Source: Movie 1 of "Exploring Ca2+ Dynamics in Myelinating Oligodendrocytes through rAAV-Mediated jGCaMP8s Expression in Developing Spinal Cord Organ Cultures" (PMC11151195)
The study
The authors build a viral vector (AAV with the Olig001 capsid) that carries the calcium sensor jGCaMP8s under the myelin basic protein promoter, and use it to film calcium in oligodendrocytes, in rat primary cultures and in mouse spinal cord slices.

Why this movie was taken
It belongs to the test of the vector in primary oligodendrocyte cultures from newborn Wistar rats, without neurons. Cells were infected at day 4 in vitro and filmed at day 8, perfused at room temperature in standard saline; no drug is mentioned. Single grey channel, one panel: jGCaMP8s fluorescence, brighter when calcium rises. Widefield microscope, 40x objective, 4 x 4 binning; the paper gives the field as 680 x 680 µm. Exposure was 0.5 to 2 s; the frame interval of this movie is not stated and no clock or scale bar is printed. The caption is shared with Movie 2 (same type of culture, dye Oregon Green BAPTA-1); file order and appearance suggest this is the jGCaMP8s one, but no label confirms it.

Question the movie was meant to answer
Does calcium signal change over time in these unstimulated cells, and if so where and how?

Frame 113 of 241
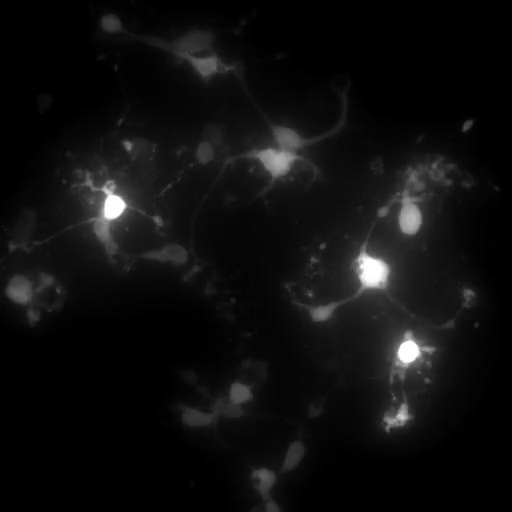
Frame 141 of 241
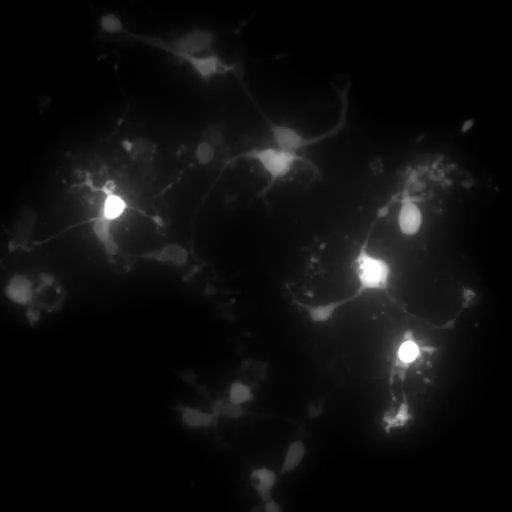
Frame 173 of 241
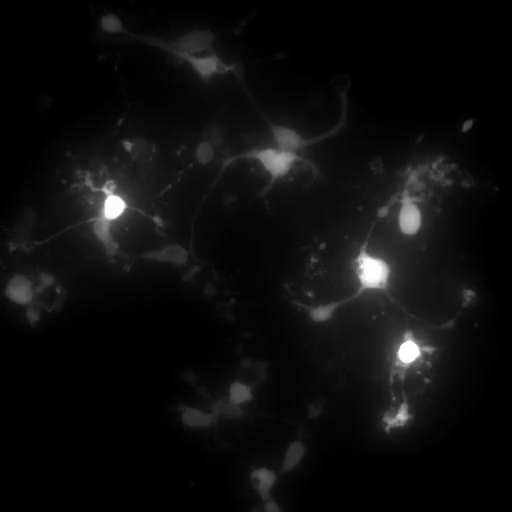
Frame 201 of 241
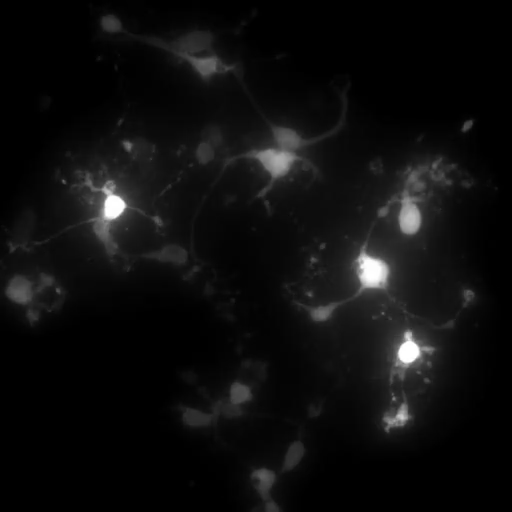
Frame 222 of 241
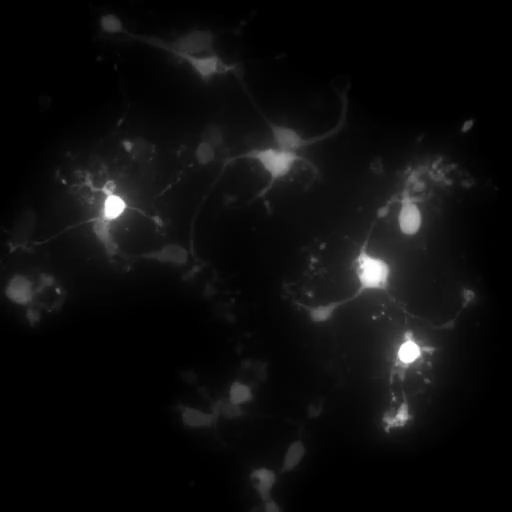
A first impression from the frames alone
An almost invisible branch fires twice in place, and its parts recover separately the second time. Seen: the tuft and thread show at 122-127, fade, and return at 198-201 together with the stub on the lower cell. The stub then loses over half its rise, but the thread and spots stay lit at 222 and the outermost spot brightens until about 217. The first event faded much sooner than the second. Inference: the contact zone may be a bridge where two cells' fine processes meet, with signal persisting in only one of them. Prolonged entry or failing clearance in thin segments would also fit. Recurrence argues against drifting debris.

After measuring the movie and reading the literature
Same cell branch lights twice, differently each time
In one unstimulated cultured oligodendrocyte, a fine branch had a small calcium rise that faded and, about two and a half minutes later, a larger one at the same spots that came with a rise around the cell body and had not faded when the film ended.

Two things cannot be settled from this film: which cell owns the thread, and whether the soma follows or leads the branch, because its centre is saturated. The claim covers one branch, two events, one movie.

The branch really does light twice in place. Against its flanks the thread goes from nothing to 7.5 grey levels at frames 122-125, fades by about 150, and returns to 7.9 from about 205 to the last frame. Six bright points recur within about a pixel, drift is tiny and distant structures stay equally sharp. Debris and focus are poor explanations.

The events differ in reach. The first starts in thread and tuft and creeps outward to the spots over roughly 10-17 frames, while the stub changes by about 2%. The second shows in thread and tuft at about 199, the stub at 200, most spots at 200-201 and the soma edge at 204. Of three saturated somata only this one grows afterwards.

The reader's separate recovery is partly right. By the end the stub keeps about 40% of its rise, the stub-thread border 70-86%, the thread nearly all. Only the stub falls, and the soma stays raised, which contradicts signal persisting in just one of two cells. A single branch of the lower cell is the simplest inference. Against it, contrast also grows where the thread crosses the upper cell's process, and soma area rose once (150-170) without a branch event.

Compression freezes blocks, so plateaus are flattened. Thread and tuft blocks were refreshed at 226-229 without decay, so their persistence is probably real; for the outer spots it is uncertain.

The long second event is not distinctive. Outside this cell, 5 of 12 late clusters and 20 of 64 earlier ones were unrecovered after 35 frames, and cluster counts do not rise late, which weakens a light-damage account. Fig 2F and 2H show durations up to about 90 s and larger events lasting longer, though slices at DIV14 lack that link. The paper does not mark this branch in Fig 2C.

Repeated local transients in neuron-free oligodendrocytes are known (PMC7438061), but short and sparing the soma. Failing versus soma-invading events are known in astrocytes (PMC11089000). Neither other movie opened showed this geometry. This is one modest new case of a known kind; cause and direction remain untested.

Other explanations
1) Bridge between two cells with signal persisting in only one (first reader): about 12%. For: the thread crosses the upper cell's process, and contrast rises at the crossing. Against: the supposedly recovered lower cell stays raised at its soma; retention is graded along the branch (0.4, 0.7, 1.0, 1.1).
2) Prolonged entry or failed clearance specific to thin segments: about 12% as a contributor. For: thread and tuft hold while the stub falls. Against: the same thread and tuft cleared by 160 in event 1; the film ends about 40 frames after onset.
3) Light or late-recording stress sustaining event 2: about 20% as a contributor. For: event sites outside this cell rise from 72 (onset 121-180) to 132 (181-221). Against: counted as clusters there is no rise (15, 28, 21, 24 in four windows), and the share unrecovered after 35 frames is 6/15, 10/28, 4/21, 5/12, so late persistence is not distinctive. No no-light control.
4) Codec freezing makes the persistence: about 10% for thread/tuft, higher for outer spots. Against: re-coded blocks did not fall.
5) Focus shift or drifting debris: under 3%.

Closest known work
Nearest in the same cell type: PMC7438061 (Rui 2020, opened, Results read in part). Neuron-free rat oligodendrocytes show spontaneous transients confined to process segments, often several per site. Differs: those last a few seconds and spare the soma; here tens of seconds, and the second comes with a soma rise. Nearest in pattern: PMC11089000 (Rupprecht 2024, passages read). In astrocytes, low-amplitude events starting in processes can fail to reach the soma, while strong ones can give persistent soma activation. Differs: cell type, in vivo, arousal-gated, 82 astrocytes in one analysis. PMC11151195 (source, opened): spontaneous process events, larger ones longer in culture; this branch not singled out. PMC10767123 (opened, passages): primary oligodendrocyte transients, soma events rare. PMC4300085 (abstract only): model of abortive and propagating waves. Left as new: one example of a local, then a wider and sustained, event at the same branch of an oligodendrocyte.

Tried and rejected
Drift and defocus: rejected. Debris: same pixels twice, two spots faintly visible at baseline. Codec freezing as sole cause of thread persistence: rejected, not for spots A and B. Field-wide late burst: site counts suggested it, cluster counts did not. Persistence in one cell only: contradicted by the soma. Upper cell's process as the source: no rise along its length in event 1, but some at the crossing. Event 1 speed (about 48 µm in 9 frames, near 2.7 µm/s at 2 s per frame) is indicative only, since block updates blur timing. Searches for branch-to-soma spread, contact waves and light-induced calcium gave no closer match.

